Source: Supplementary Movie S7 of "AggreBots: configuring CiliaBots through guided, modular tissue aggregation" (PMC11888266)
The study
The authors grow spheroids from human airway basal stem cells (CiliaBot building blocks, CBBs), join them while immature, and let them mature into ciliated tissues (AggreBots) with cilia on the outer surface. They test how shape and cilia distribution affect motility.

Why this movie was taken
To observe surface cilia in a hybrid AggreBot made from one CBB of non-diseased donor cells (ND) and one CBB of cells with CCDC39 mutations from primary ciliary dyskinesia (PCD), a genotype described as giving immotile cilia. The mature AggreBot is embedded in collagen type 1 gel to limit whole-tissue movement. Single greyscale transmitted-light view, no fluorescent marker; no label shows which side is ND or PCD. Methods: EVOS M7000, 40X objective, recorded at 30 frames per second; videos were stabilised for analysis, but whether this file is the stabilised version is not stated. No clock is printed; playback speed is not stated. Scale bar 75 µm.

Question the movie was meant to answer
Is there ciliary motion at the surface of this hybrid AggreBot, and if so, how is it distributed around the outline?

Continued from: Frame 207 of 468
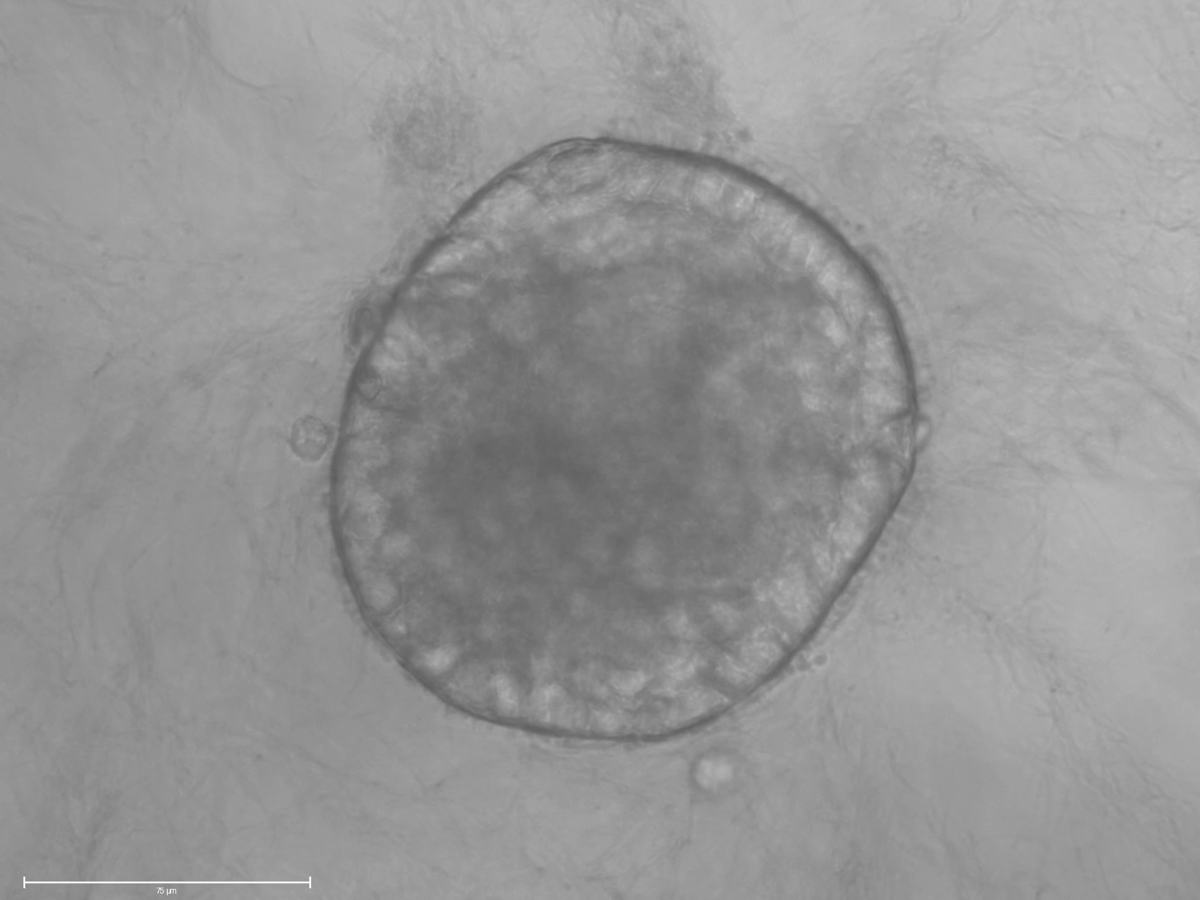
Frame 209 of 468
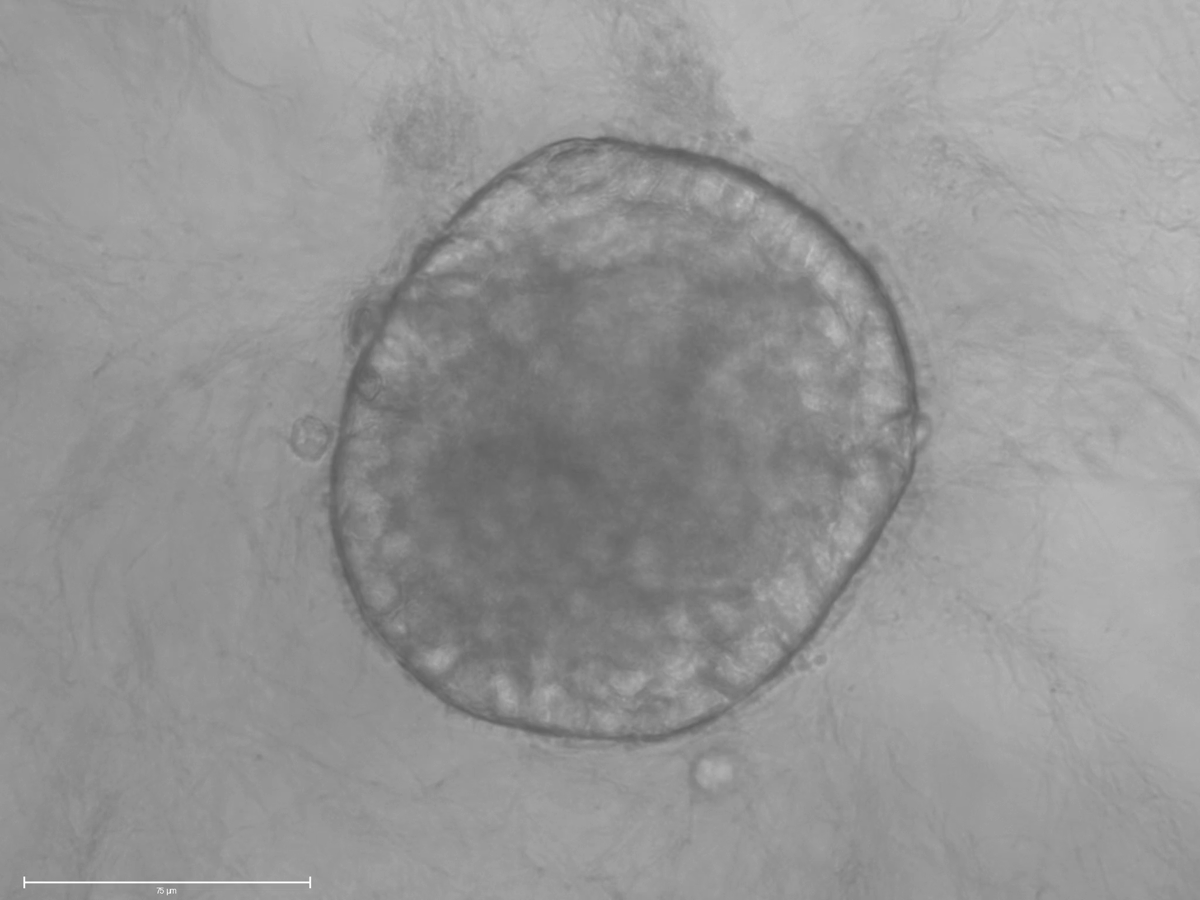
The AggreBot's cilia return toward their earlier posture in these three successive frames, about 0.07 seconds if the recording rate was kept. The crown tuft swings back over the spot it had left clear, and the fringe along the upper flank and either side of the notch is rearranged again while the column-like cells stay at rest.

The fringe does not move as one sheet. Alternating dark and light patches only a few micrometres wide show neighbouring tufts at different phases of the stroke. In other airway epithelia, such phase steps can build metachronal waves that travel over many cells and help carry mucus. No wave runs along the whole arc here, so coordination is probably local. A patch sliding a few micrometres could be a short wave or just one tuft's own sweep, and three frames cannot separate these.

The opposite flank and lower side still match the gel, without even a small, rapid twitch.

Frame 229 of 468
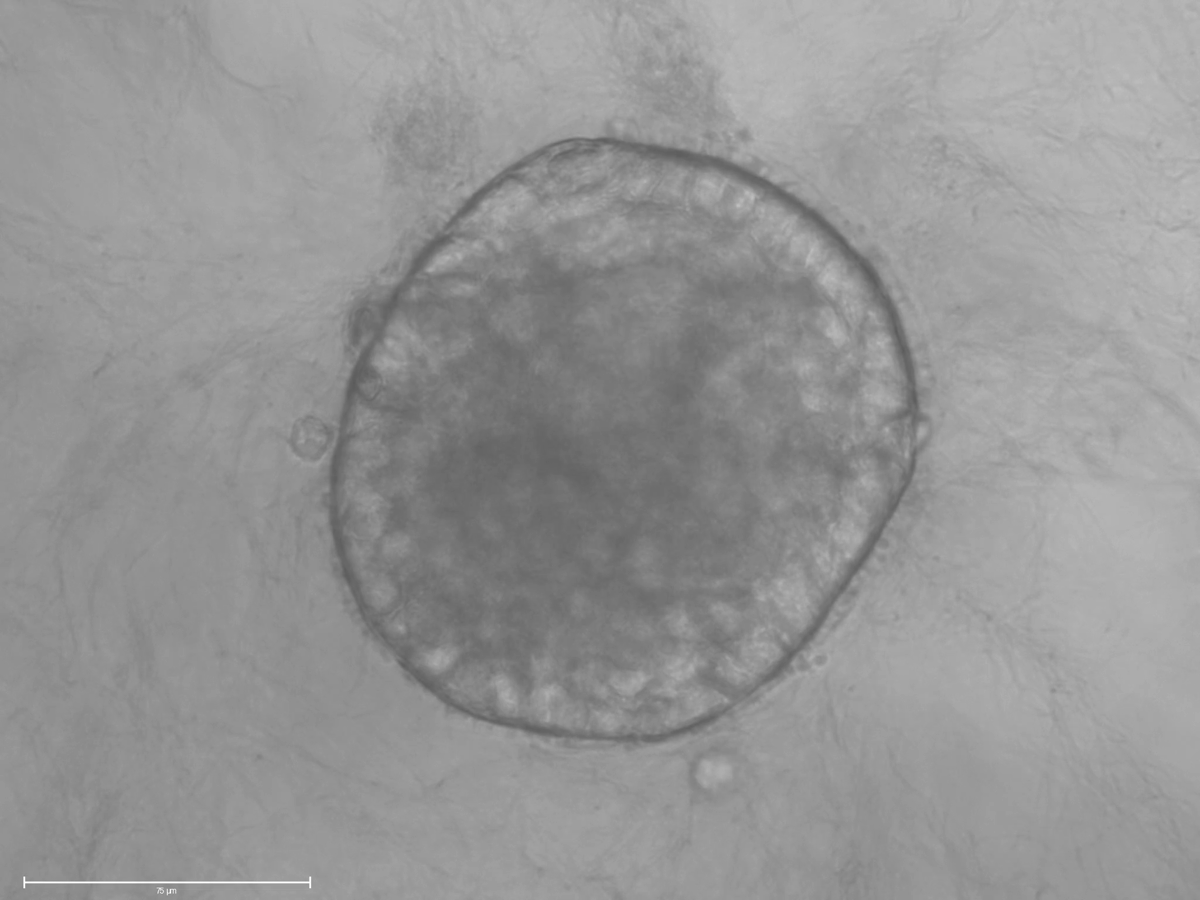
The AggreBot's cilia keep beating for another two thirds of a second, if the recording rate was kept, completing four or five strokes. The granule-like dots that come and go against the crown's apical edge are parts of the beating tuft, dark when cilia bunch across the light and pale when they part; no granule is being deposited or carried off. The larger dark granules farther out do keep their places.

The rhythm is not uniform: about 7 per second at the crown and above the notch, and nearer 6 along the upper flank and on the shoulder beyond the crown. Each ciliated cell sets its own pace from its ATP, calcium and cAMP signalling and the load on its cilia, so neighbouring cells can differ unless flow couples them. Here collagen and mucus may load some cells more than others.

The still half shows no rhythm at all, so it is not simply beating more slowly at a rate these views missed.

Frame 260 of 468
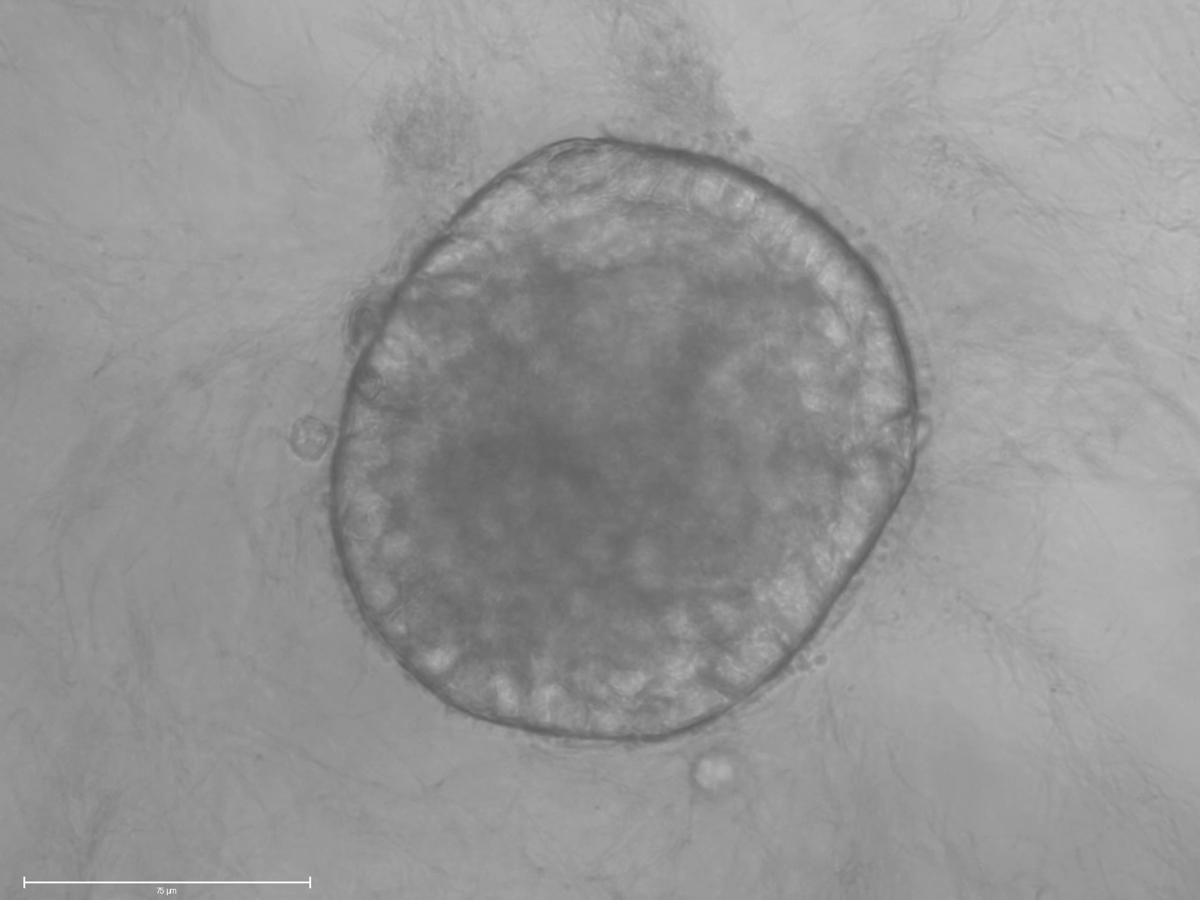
The AggreBot's crown cilia repeat their stroke about seven times in this second, if the recording rate was kept. The short dark strand at the apical edge is a tuft of cilia: it rises, leans over and vanishes into the rim, then reappears at the same place about every four frames, without tiring or moving along the surface. Its height, about 5–6 µm above the edge, fits airway cilia, known to be 6–7 µm long, allowing for their lean. This is the clearest single beating unit on the outline.

The motion fits axonemal bending about fixed basal bodies. Focus change is unlikely, because the rim just beneath stays equally sharp, and thermal jiggling would not recur on schedule. The upper flank, both sides of the notch and the shoulder beyond the crown beat at the same time, so the crown is the most visible part of a larger motile surface.

The rounded cell on the opposite flank and the fringe there remain still.

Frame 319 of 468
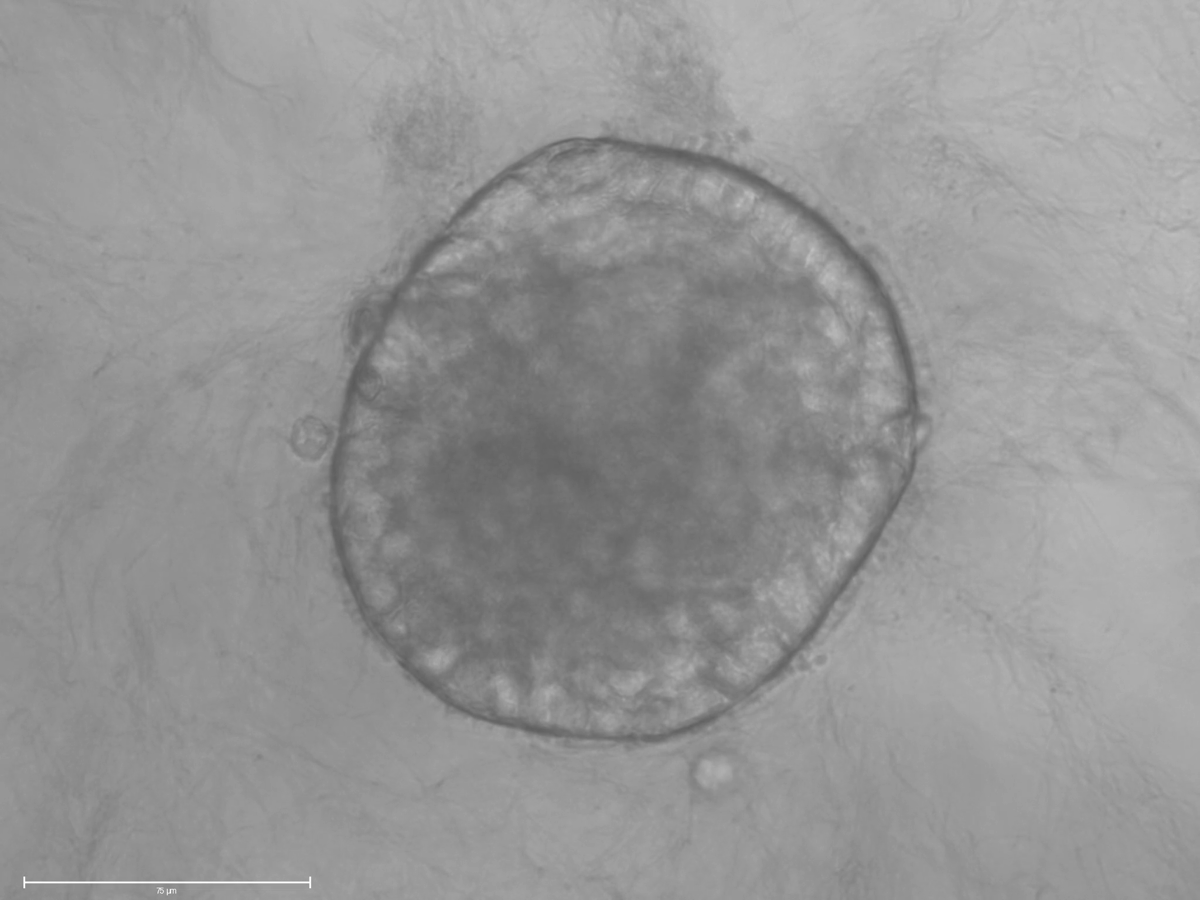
The AggreBot's cilia continue at the same pace for about two more seconds, if the recording rate was kept, roughly a dozen strokes, on the same half of the outline. The different looks of the crown edge at start and end are two phases of this cycle, not a lasting change.

The regularity settles what drives it. Beating recurs at a preferred rate, 6–7 per second at the crown, the shoulder beyond it and below the notch, and nearer 5 along the upper flank. Thermal jiggling of granules would have no preferred rate and would appear wherever granules lie. Granules do lie along the lower edge beyond the beating arc, and those stay as still as the gel, whereas one beside the upper flank rocks at the ciliary rhythm. The active part therefore has working dynein motors.

Steady rates fit cilia well supplied with ATP and not slowing under collagen's load. The non-beating half remains silent, as described for this CCDC39 genotype, but no label confirms the donor.

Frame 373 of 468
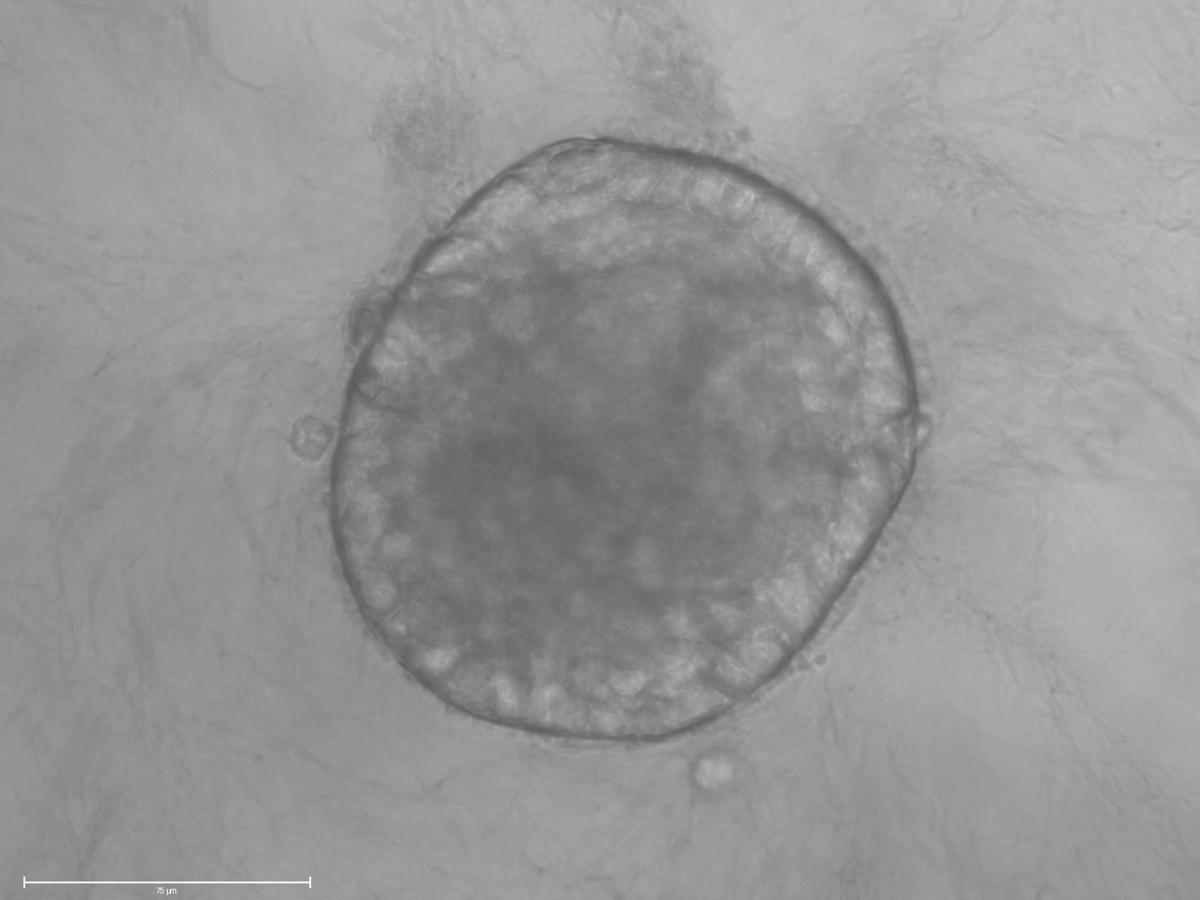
The AggreBot's cilia beat in place for about 1.8 more seconds, if the recording rate was kept, without carrying anything away. A granule just outside the upper flank is rocked back and forth by about 1 µm, at the pace of the cilia beneath it, yet ends within about 0.2 µm of where it began. Larger granules farther out barely stir.

In other airway cultures, coordinated cilia carry loose particles at tens of micrometres per second, which would have taken this granule well along the surface. It is therefore tethered, probably by mucus or collagen that yields and springs back with each stroke. The cilia do work on their surroundings, but the work goes into stretching and releasing the matrix rather than into flow. This is what embedding is meant to achieve: motility can be seen without swimming.

Granules near the still part of the outline show no such rocking, so the contrast between the two halves appears in their surroundings as well as in the fringe.

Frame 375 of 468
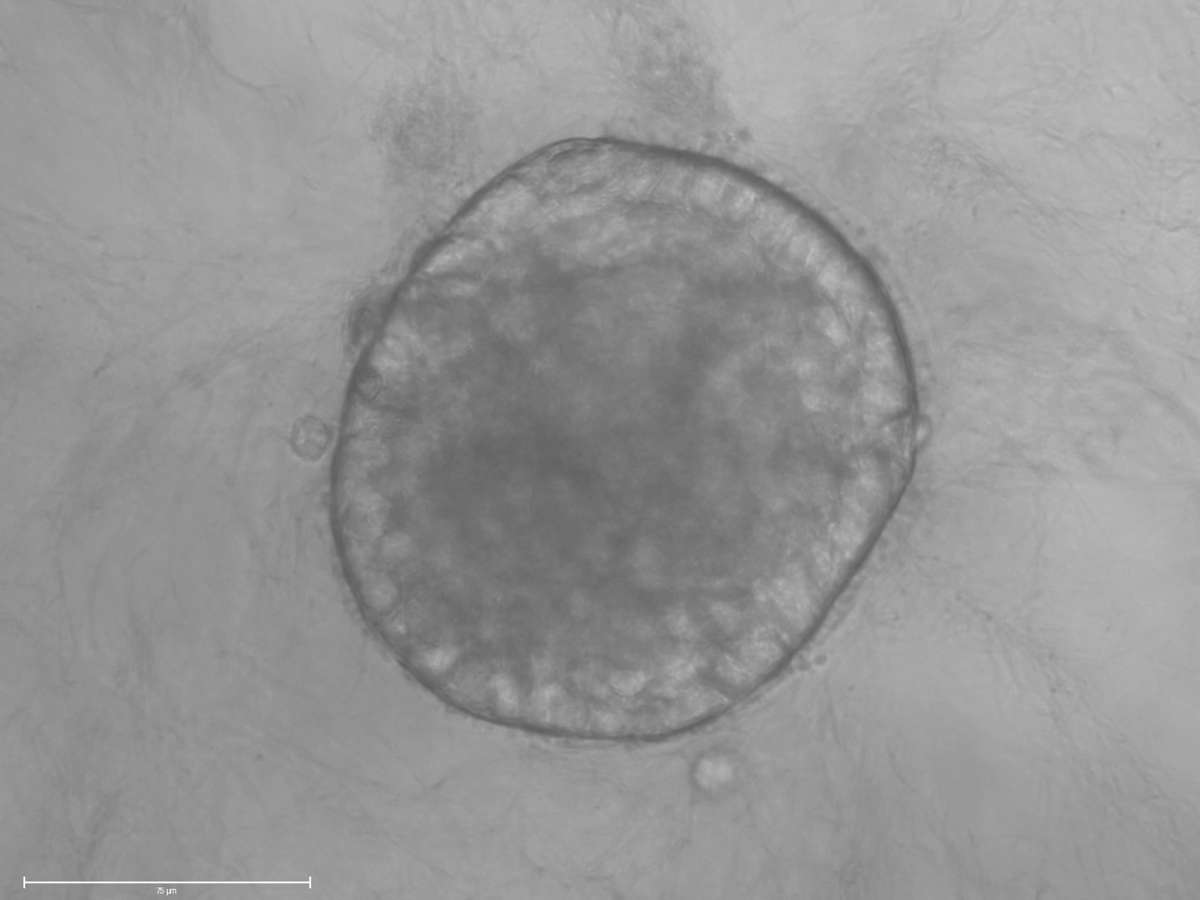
The AggreBot's cilia pass through another half stroke in these two frame steps, about 0.07 seconds if the recording rate was kept. The crown tuft sweeps over a spot that was clear at the start, and the fringe along the upper flank, around the notch and below it is rearranged four to eight times more than the gel, whose slight whole-picture flicker here is shared by all regions.

The still half needs care before it is called mutant. In other work, cilia lacking CCDC39 are not always motionless: stiff beating of reduced amplitude is reported, and outer dynein arms remain on the axoneme (PMC11274998). A patient with a CCDC40 defect, affecting the same ruler, had a mix of immotile and stiff, flickering cilia in airway spheroids (PMC5364668). The quiet flank and lower side show neither a stroke nor a visible twitch here. Its cilia could be immotile, twitching too finely to see at this scale, or absent; in each case they do not sweep the gel as the active half does.

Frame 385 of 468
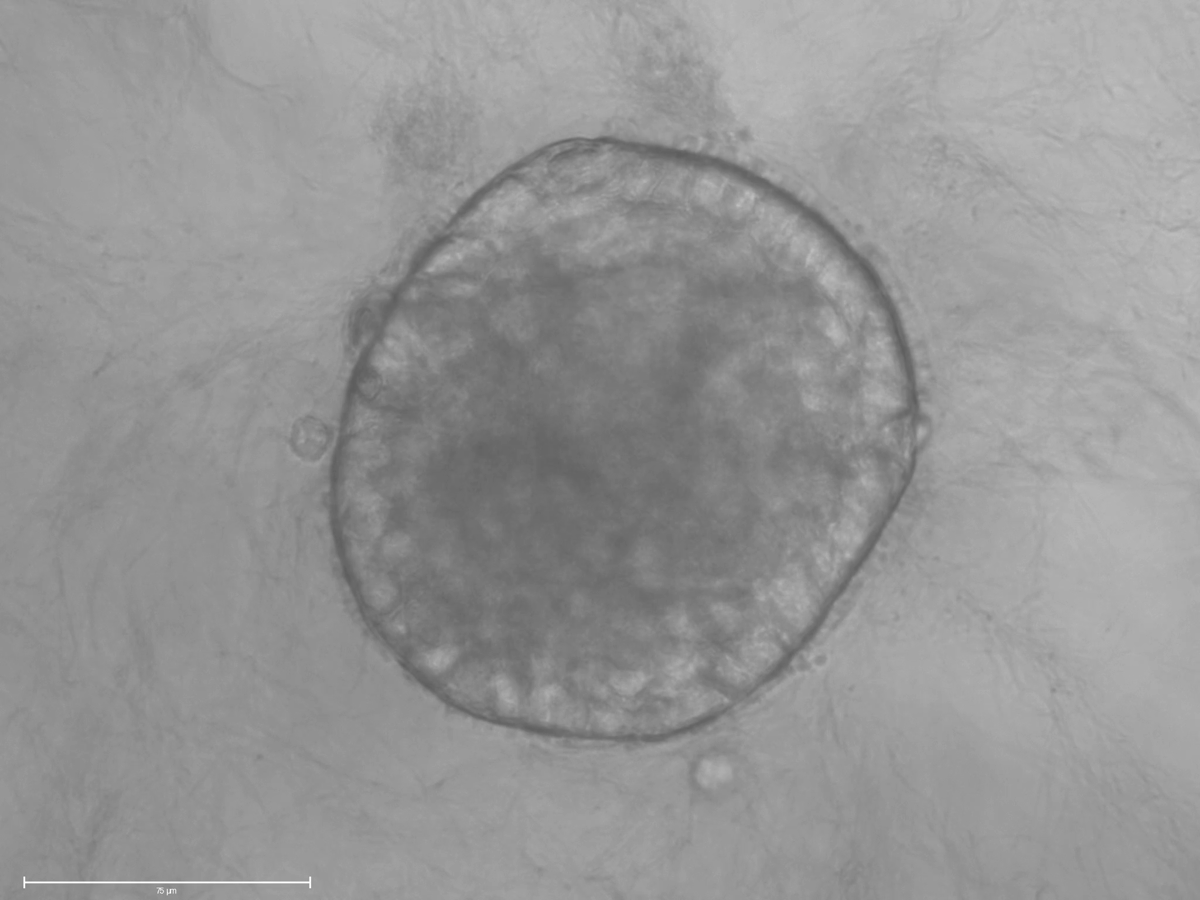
The AggreBot's cilia complete about two more strokes in this third of a second, if the recording rate was kept. The crown tuft darkens its spot and clears it in turn, less regularly than before, and the fringe alternates along the upper flank, on both sides of the notch and on the shoulder beyond the crown. The irregular moments probably come from several tufts overlapping along the line of sight with slightly different rhythms, so that they sometimes reinforce and sometimes mask one another.

The column-like rim cells and the notch hold position through each stroke. Cilia are very thin and soft beside the junction-bound epithelium, and each one's push is brief and opposed by its recovery stroke, so the tissue does not visibly flinch.

The opposite flank and lower side again change no more than gel. Motility therefore remains confined to its half, as expected if motor defects act within each mutant cell and are not rescued by healthy neighbours.

